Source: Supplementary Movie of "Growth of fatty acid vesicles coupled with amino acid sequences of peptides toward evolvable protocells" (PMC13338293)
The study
The authors use vesicles made of decanoic acid/decanoate (DA), a simple fatty acid, as model primitive cell compartments, and test how feeding them DA, alone or with amino acids or short peptides, affects them. There are no living cells.

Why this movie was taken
Most measurements in the study compare small vesicles in bulk before and after 2 h of feeding; this is a direct, time-resolved view of one giant DA vesicle under constant feeding. The vesicle is held by gentle constant suction on a holding pipette (left; inner diameter about 6 µm), with part of its membrane drawn inside the pipette. An injection pipette (right; inner tip about 2 µm), about 20 µm away, ejects 100 mM DA micellar solution at constant pressure. No peptide is described for this experiment. Greyscale single view, no fluorescent marker. The red and green arrows are reference positions along the holding pipette. The printed clock runs from 0:00 to 1:22 (read as min:s); whether 0:00 is exactly the start of injection is not stated. Scale bar 50 µm.

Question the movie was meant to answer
Does the membrane area of a held vesicle change while DA solution is supplied, and if so, how does it change over time?

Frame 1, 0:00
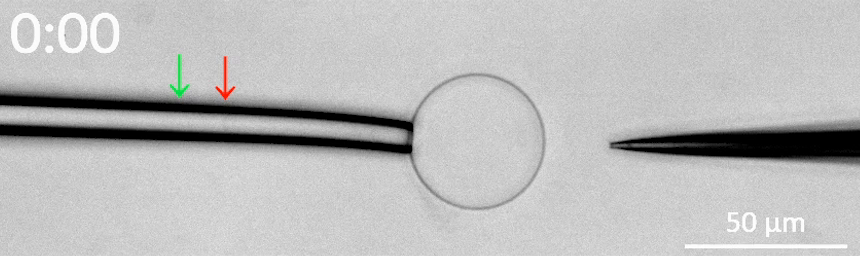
The system is a single giant vesicle whose wall is a fluid bilayer of decanoic acid and its ionised form, decanoate, hydrogen-bonded as neighbours at a pH near the acid's apparent pKa. These single-chain molecules are known to swap rapidly between bilayer, monomers and micelles, so the membrane can in principle gain amphiphile from solution without any enzymes.

At 0:00 the vesicle is intact and taut. Its outer part is a smooth sphere about 41.5 µm across with no visible buds, tubes or folds, as expected when gentle suction pulls out slack. The aspirated membrane forms a tongue whose cap crosses the bore as a faint line beside the red reference, so the tongue is about 58 µm long and holds roughly a sixth of the membrane. It acts as a gauge: at constant suction and nearly constant volume, added area lets it advance, about 4 µm per 1%, while lost area makes it retreat.

The feeding pipette sits about 20 µm from the free face, ready to deliver decanoate micelles, which must break up or fuse and partly protonate to join the bilayer. Whether flow has begun is unclear. Micelles could also solubilise membrane, and osmotic water loss could lengthen the tongue without new area, so the sphere's size must be followed too.

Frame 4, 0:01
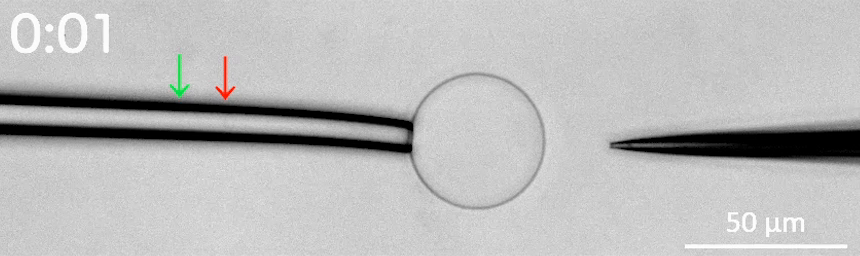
The vesicle has not yet gained measurable membrane in this second. The tongue's cap stays beside the red reference, with no advance, and the outer sphere keeps its diameter, smooth outline and seat on the holding pipette. No buds, tubes or dimple face the feeding pipette, so the membrane shows no sign of rupture or gross solubilisation, and the suction still holds it taut.

This does not show that uptake is absent. Micelles diffusing 20 µm would need roughly a second or more, though a jet would bring them sooner, and they must then join the bilayer. The tongue can be read to a few tenths of a µm here, so a gain below roughly 0.1% of the area would escape notice. The sphere is a far poorer gauge: at constant volume, 1% more area would lengthen the tongue by about 4 µm yet narrow the sphere by only about 0.1%. This interval serves best as a baseline.

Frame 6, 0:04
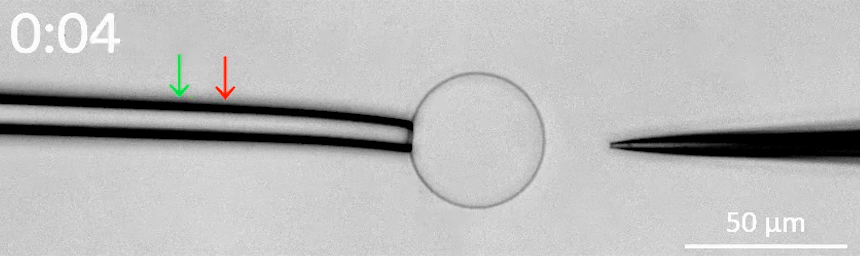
The vesicle shows at most the first hint of a response three seconds later. The tongue's cap lies about 0.2 µm deeper than at the start, which is within the error of placing it, while the outer sphere stays about 41.5 µm across, round and smooth, without buds, tubes or a dent facing the feeding pipette. The cap has not retreated measurably, so any arriving micelles are not dissolving the bilayer on balance.

The steady sphere also argues against a large change in enclosed volume, since a 2% loss of water would narrow it by about 0.3 µm. Very slow uptake, a balance of uptake and loss, or feed that has not yet arrived all remain possible.

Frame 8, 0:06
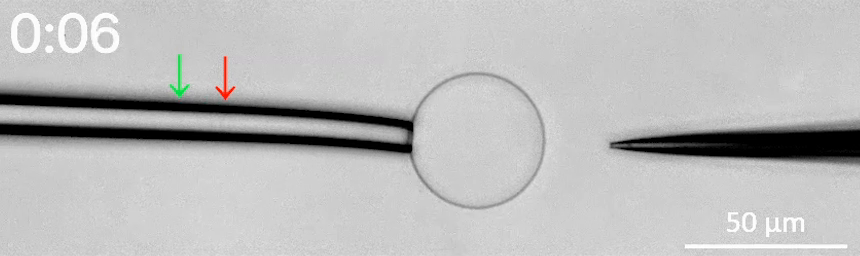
The vesicle is probably beginning to gain membrane. By 0:06 the tongue's cap sits roughly 0.8–1 µm deeper in the bore than at 0:00, just beyond the red reference. At constant volume that needs only about 0.2% more area, close to what can be resolved in one step, so the start is tentative. The outer sphere is still about 41.5 µm across, round, smooth and seated on the holding pipette, so the bilayer remains a sealed, tensed barrier with no sign of the rupture or detachment that heavy solubilisation by decanoate micelles could cause.

The likeliest reading is that decanoate from the feed has started to enter the membrane slightly faster than it leaves, with suction drawing the extra area inward. The flow itself is invisible here, so the moment the feed reached the membrane is unknown.

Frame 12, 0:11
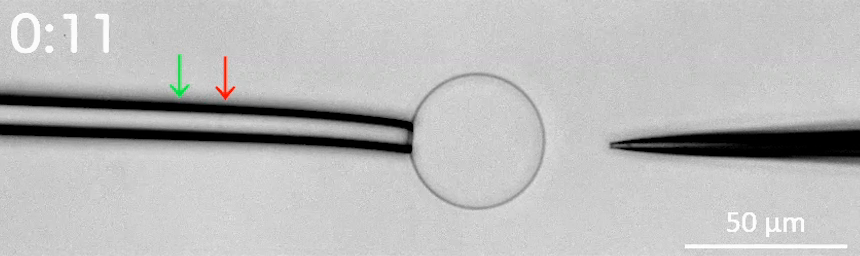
The vesicle now appears to be growing slowly: the tongue's cap has reached about 1.5 µm beyond its starting place beside the red reference, roughly 0.4% more membrane at constant volume. Net insertion of decanoate would produce such a creep, with suction carrying the new area into the bore as it arrives. The outer sphere stays about 41.5 µm across, smooth and sealed, with no buds, tubes or dent on the face toward the feed, so the bilayer is not visibly being broken down and its enclosed volume has not changed greatly.

If injection was already running at 0:00, micelles should have crossed the 20 µm gap by now even by diffusion alone. The early advance fits that timing. The slow pace suggests that entry only just outruns loss back to solution, or that little feed is yet reaching the membrane; the cap's position cannot separate these.

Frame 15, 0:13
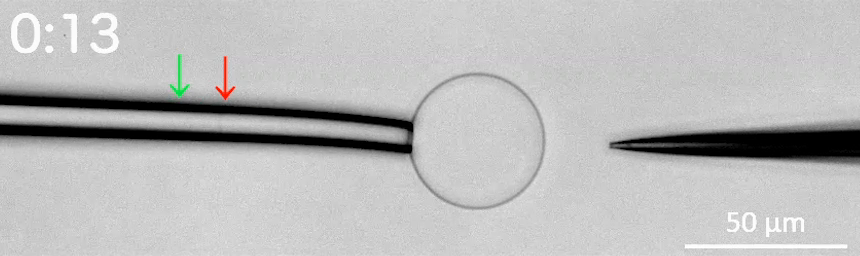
The vesicle continues its slow gain: the tongue's cap, a faint line across the bore, lies about 1.8 µm beyond the red reference where it began. That is nearly 0.5% more membrane if volume is constant, while the outer sphere remains about 41.5 µm across, smooth and seated on the holding pipette. The last two seconds add only about 0.2–0.3 µm, too little to time a change of pace, but the position fits the slow creep since the start.

The tongue is now almost 60 µm long and holds roughly a sixth of the vesicle's membrane. Advancing the full 14 µm from the red to the green reference at constant volume would need about 3–4% more area, yet would move only about 1% of the sphere's volume and narrow its diameter by about 0.4% (0.15 µm). Decanoate is therefore probably joining the bilayer slowly, with nearly all visible consequence inside the bore.

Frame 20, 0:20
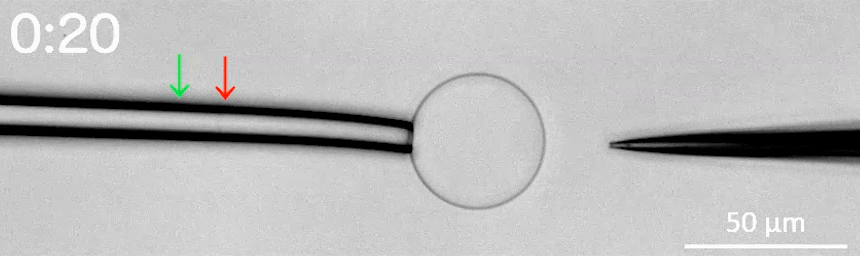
The vesicle gains little over these seven seconds. The tongue's cap holds almost still from 0:13 to 0:18 and by 0:20 lies about 2.1 µm beyond its start, an advance of only about 0.3 µm. Entry of decanoate is therefore only slightly ahead of loss for the moment, or the pause is simply a fluctuation, since the cap can be placed only to a few tenths of a µm. It does not retreat, so the bilayer is not on balance dissolving.

The outer sphere remains about 41.5 µm across, smooth and sealed to the holding pipette. The total so far, about 0.5% more membrane, would narrow it by only about 0.02 µm at constant volume, far too little to see, so the tongue alone carries the evidence.

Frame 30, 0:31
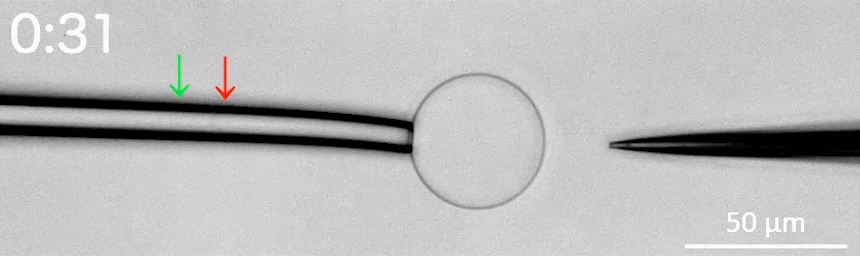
The vesicle is clearly gaining membrane. The tongue's cap moves about 1.7 µm deeper in these eleven seconds, reaching about 3.8 µm beyond its start, close to 1% more area at constant volume. Over the first half minute the advance averages about 0.12 µm/s. Slow net insertion of decanoate best explains such steady creep, and no buds, tubes or slack folds appear, so suction takes up the new area as fast as it forms.

The outer sphere is still about 41.5 µm across, smooth and sealed. If water loss alone were lengthening the tongue, the sphere would have had to give up its own membrane and narrow by nearly 0.3 µm; it has narrowed by less than 0.05 µm, so added area is favoured.

A blurred speck lies in the gap between feeding tip and vesicle at 0:27 and probably overlaps the vesicle's edge by 0.29 min:s clock 0:29, which would be about 5 µm/s toward the membrane. That fits a running feed, though one speck could also be bath drift.

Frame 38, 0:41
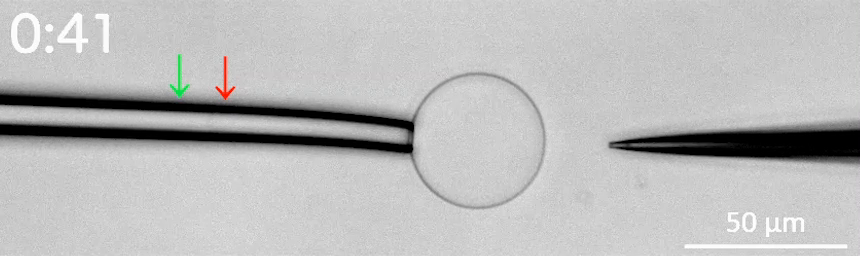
The vesicle keeps gaining membrane at the same slow pace. Over these ten seconds the tongue's cap moves a further 1.1–1.2 µm, to about 5 µm beyond its start, about 1.2% more area at constant volume. The advance over the first 41 seconds is close to steady at about 0.12 µm/s, so decanoate is probably entering only somewhat faster than it leaves, without an early burst and plateau. The outer sphere stays about 41.5 µm across, smooth and sealed.

The smoothness says something about how uptake proceeds. Decanoate arriving from outside would enter the outer leaflet first, and a lasting excess there would favour outward buds or tubes. None appear. In other fatty-acid membranes, the protonated acid flips between leaflets quickly, so here it could even out such an imbalance, while suction tension also opposes budding.

Decanoate micelles are typically kept in alkaline solution, and a large local pH rise would deprotonate the bilayer and favour its dissolution. The intact, growing membrane suggests that the surrounding buffer is probably limiting that effect.

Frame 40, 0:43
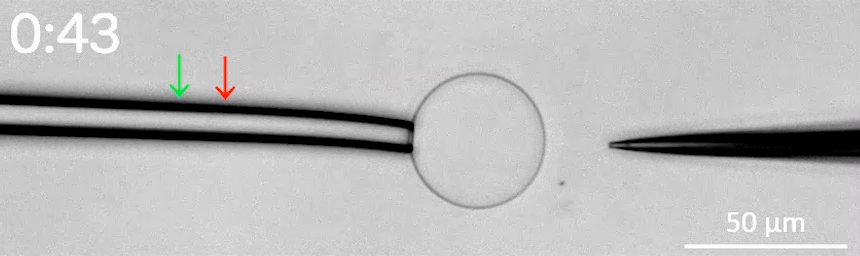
The vesicle shows no resolved further gain over these two seconds: the tongue's cap is still about 5 µm beyond its start beside the red reference, roughly a third of the way to the green one. The average pace so far predicts only about 0.25 µm here, so a brief pause and continued slow decanoate entry look alike. The outer sphere stays smooth and sealed at about 41.5 µm across.

There is a hint about delivery. A small particle now lies just off the vesicle's feed-facing side, while at 0:41 blurred specks lay farther out, toward the feeding pipette. If it is one of these, the fluid outside may be moving toward the vesicle at several µm per second or more, as a running feed would produce. Two frames cannot establish its identity, and stray drift or suction leakage could carry it too.

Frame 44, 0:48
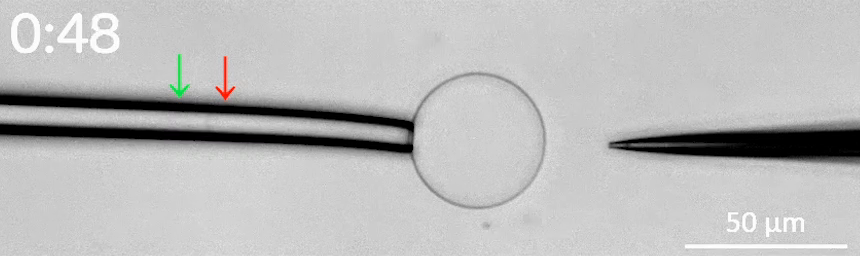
The vesicle goes on gaining membrane slowly, with the extra area drawn into the holding pipette. The tongue's cap, now more distinct, lies about 5.6 µm beyond its start beside the red reference, having moved about 0.7 µm in five seconds. At constant volume the total needs about 1.4% more membrane, which suits gradual net insertion of decanoate at a nearly constant pace so far. Water loss alone would have narrowed the sphere by about 0.4 µm, but it has narrowed by less than 0.1 µm, so water loss can be only a minor contributor.

Delivery is better supported. The particle off the feed-facing side has swept about 27 µm around the vesicle's flank toward the holding pipette, at roughly 6 µm/s. This looks like fluid pushed past the sphere by a running feed, although background drift remains possible. The bilayer stays sealed and smooth in this flow.

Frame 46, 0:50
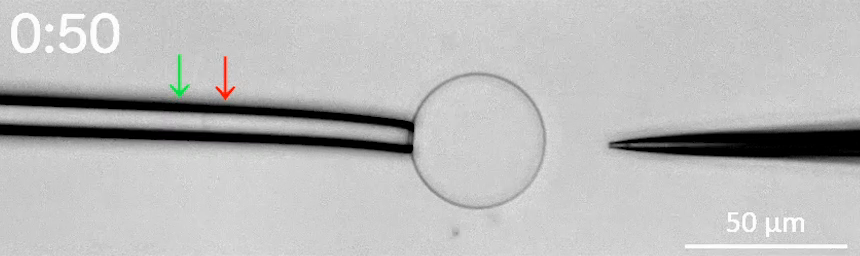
The vesicle gains membrane faster in this step: the tongue's cap moves about 0.9 µm in roughly two seconds, to about 6.5 µm beyond its start, or about 1.6% more area in total. At the earlier pace of about 0.12 µm/s only 0.3 µm would be expected. One step is not enough to prove a change of rate, since the cap is placed only to a few tenths of a µm, but the direction is clear: decanoate is entering faster than it leaves.

Two particles below the sphere both drift about 10 µm toward the holding pipette, supporting moving fluid, though their similar speeds also fit general bath drift.

Supply is unlikely to be limiting if the feed is arriving: a 1% area gain would need roughly the decanoate in 10 µm³ of undiluted feed. How much reaches the membrane undiluted, insertion, transfer between leaflets or loss back to solution would more likely set the pace. The smooth sphere shows no net dissolution.

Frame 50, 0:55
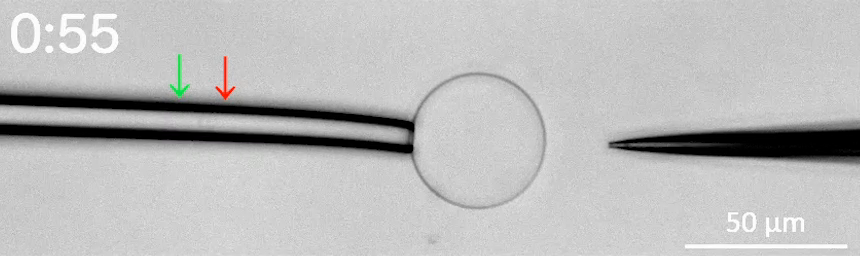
The vesicle is now gaining membrane about twice as fast as before. The tongue's cap moves about 1.3 µm in five seconds, to about 7.8 µm beyond its start, past halfway to the green reference, for a total of about 1.9% more area at constant volume. Since 0:48 the advance has averaged roughly 0.3 µm/s, against about 0.12 µm/s over the first 41 seconds. Decanoate entry has probably risen, perhaps because feed has built up around the vesicle, but a fall in loss back to solution would look the same. The membrane itself is only about 2% larger, so a bigger absorbing surface cannot explain it. The sphere stays smooth, about 41.5 µm across, with no slack outside.

The flow evidence is less simple. The particle below the vesicle drifts about 6 µm toward the holding pipette in the first two seconds, then only about 1 µm in the next three, while blurring and moving slightly away. It has probably left the faster stream or focal plane, though weaker flow is possible.

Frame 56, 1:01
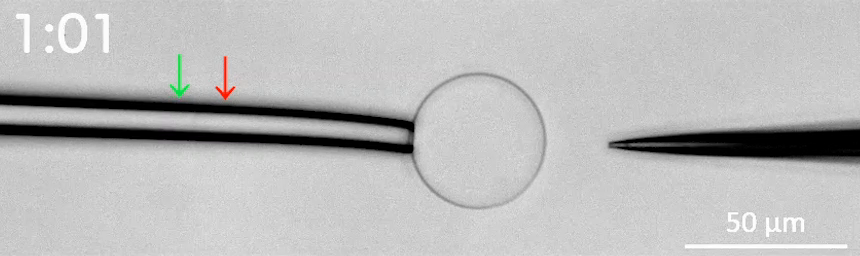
The vesicle keeps gaining membrane at the faster pace: the tongue's cap advances about 1.4 µm in six seconds, to about 9.2 µm beyond its start, two-thirds of the way to the green reference. At constant volume this is about 2.3% more area. The sphere stays smooth and sealed, so net decanoate entry goes on without slack or dissolution.

The sphere now bears strongly on the cause. Water loss alone, at fixed area, would need about 4% of the volume and narrow it by nearly 0.7 µm; new membrane at constant volume would narrow it by only about 0.1 µm. The measured narrowing is well under 0.1 µm. Added area, rather than lost water, therefore accounts for nearly all of the advance.

The particle below the vesicle moves 1–2 µm farther away by 0:57, no longer toward the holding pipette, and then disappears, so it gives no further support for steady feed flow.

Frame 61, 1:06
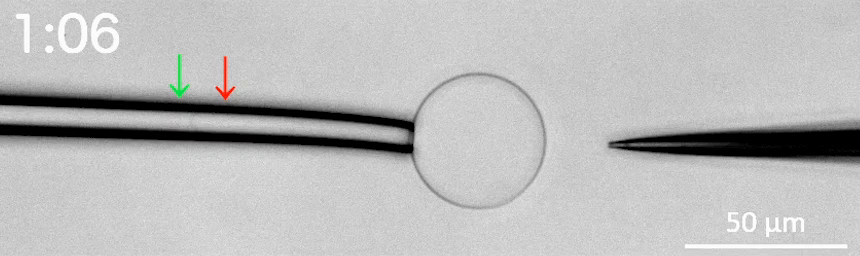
The vesicle continues to gain membrane: the tongue's cap moves about 0.8 µm over these five seconds, to about 10 µm beyond its start, or about 2.5% more area at constant volume. The step is a little smaller than the last, within the scatter, and shows no plateau. The sphere stays smooth and sealed at about 41.5 µm across, so decanoate entering the bilayer is taken up into the bore as it arrives.

The constant suction helps in interpreting the advance. It should hold membrane tension nearly fixed, so elastic stretching alone would not be expected to keep lengthening the tongue. A gradual advance points to added decanoate, unless incoming amphiphile or local pH softened the bilayer and let it stretch further at the same tension. Suction also matters for uptake itself: in a published protocell model, membrane growth depends on external lipid concentration and on tension (PMC12113545). No particle is visible now to show whether feed is still flowing.

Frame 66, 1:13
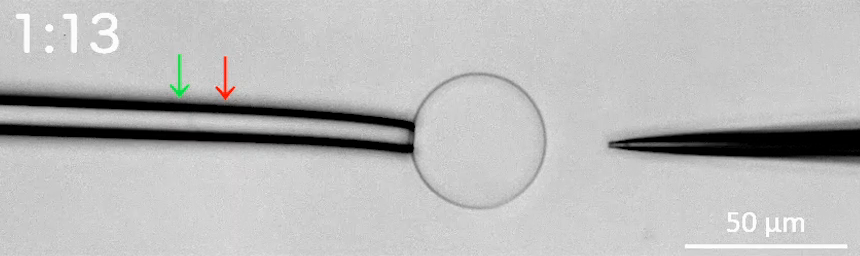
The vesicle gains membrane a little more slowly here: the tongue's cap moves about 0.9–1 µm in seven seconds, to about 11 µm beyond its start, roughly three-quarters of the way to the green reference. That averages about 0.14 µm/s, below the pace since 0:48, but the cap still creeps forward and the dip may be no more than scatter. Decanoate entry has not yet come into balance with loss. The outer sphere stays smooth and sealed, so the bilayer is neither dissolving appreciably nor building up slack outside.

The total gain is about 2.7% of the membrane at constant volume, or around 175 µm² of bilayer. That would be on the order of a billion decanoate molecules, assuming about 0.3 nm² each. A faint blurred speck well away from the vesicle does not show whether feed is still flowing.

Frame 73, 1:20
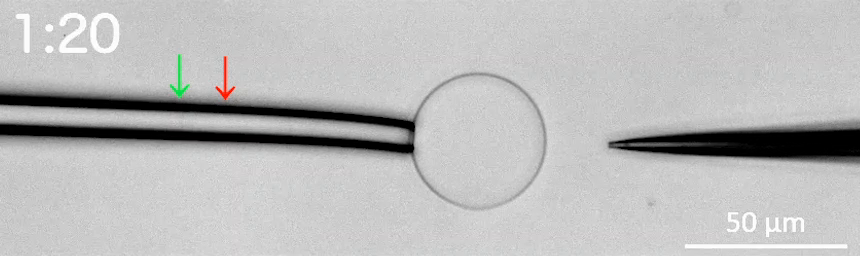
The vesicle gains membrane quickly again: the tongue's cap advances about 2.4 µm in seven seconds, roughly 0.35 µm/s, to about 13.4 µm beyond its start and almost at the green reference. At constant volume that is about 3.3% more area. The slower stretch just before was therefore not the start of a plateau, and net decanoate entry continues more than a minute into the clock.

The outer sphere remains smooth and sealed. It has narrowed by only about 0.1 µm since 0:00, close to the 0.14 µm expected if volume is kept and membrane is added, and far from the 1 µm that water loss alone would require.

A particle, probably the earlier faint speck come into focus, drifts about 10 µm toward the feeding pipette, mostly between 1:15 and 1:18, then veers slightly toward the vesicle. A running jet draws surrounding fluid inward like this, so feeding may be continuing, but one particle cannot exclude bath drift.

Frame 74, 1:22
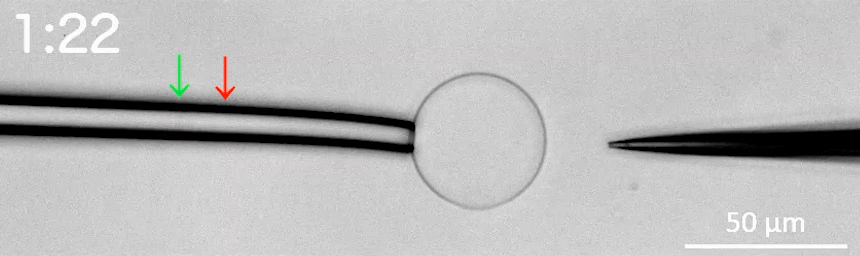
The vesicle ends the recording intact and still gaining membrane. The tongue's cap moves a further 0.7 µm or so and reaches the green reference, about 14 µm beyond its start beside the red one. At constant volume this is a total gain of about 3.5% in area, near 230 µm² of bilayer. The sphere is smooth and only about 0.1 µm narrower than at 0:00, so its volume is nearly conserved and no slack is left outside.

Over the whole clock, the advance was gradual and without a plateau: about 0.12 µm/s up to 0:41, then about twice that, unevenly, to the end. Slow net insertion of decanoate, drawn in by suction, is the best explanation. Whether uptake would later slow or reach balance with loss lies beyond the recording.

Delivery gains some support. The particle moves another 7 µm or so, obliquely toward the gap between the feeding tip and the vesicle. That bend fits fluid being drawn into a running jet, although bath drift could contribute.

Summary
The system is a giant vesicle whose fluid bilayer of decanoic acid and decanoate can exchange molecules with surrounding solution without enzymes. Gentle suction holds it and draws spare membrane into a tongue inside the pipette, so the tongue, far more than the sphere, reports area gained or lost. From 0:00 to 1:22 the tongue's faint cap crept from the red reference to the green one, about 14 µm, as an initial tongue of about 58 µm lengthened to about 72 µm. The sphere stayed sealed and smooth, without buds, tubes or gross dissolution, and narrowed only from about 41.5 to 41.4 µm. The vesicle therefore gained roughly 3–4% of its membrane, probably by slow net insertion of decanoate. Particles passing the vesicle at 0:43–0:53, and moving toward the gap between feed tip and vesicle at 1:15–1:22, suggest flow but do not prove feeding.

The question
Yes: membrane area rose while decanoate was supplied, gradually and without a plateau. The cap barely moved in the first few seconds, was about 2 µm in at 0:20, 5 µm at 0:41, 9 µm at 1:01 and 14 µm at 1:22. The pace was about 0.12 µm/s up to 0:41 and about 0.22 µm/s afterwards, with smaller pauses and spurts that may be scatter. At constant volume this is about 0.5%, 1.2%, 2.3% and 3.5% more area. Water loss alone would have narrowed the sphere by about 1 µm, ten times what was measured, so the tongue did not lengthen merely by dehydration. That the new area is decanoate from the feed is inferred: the movie has no unfed control, and a slow change in suction or membrane stiffness is not excluded.

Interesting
1. The gain roughly doubled its pace after about 0:45. The membrane had grown by little more than 1%, so a larger absorbing surface cannot be the reason. Feed building up around the vesicle, or slower loss back to solution, is a guess. The change of pace is fairly certain, the cause is not. Dye in the feed and several vesicles with timed injection would test it.

2. The membrane stayed smooth although feed would enter its outer leaflet first. Protonated decanoic acid may flip quickly enough to balance the leaflets, with suction removing slack. The absence of visible buds is fairly certain, the cause is not. Feeding at lower suction, with plain buffer as control, would test this.

3. The bilayer grew rather than dissolved while facing a 100 mM micelle source. Surrounding buffer probably limits any local pH rise that would favour dissolution, but diluted delivery could explain it too. Net gain is clear; the reason is a guess. A pH-sensitive dye near the membrane, with varied buffer strength, would help.

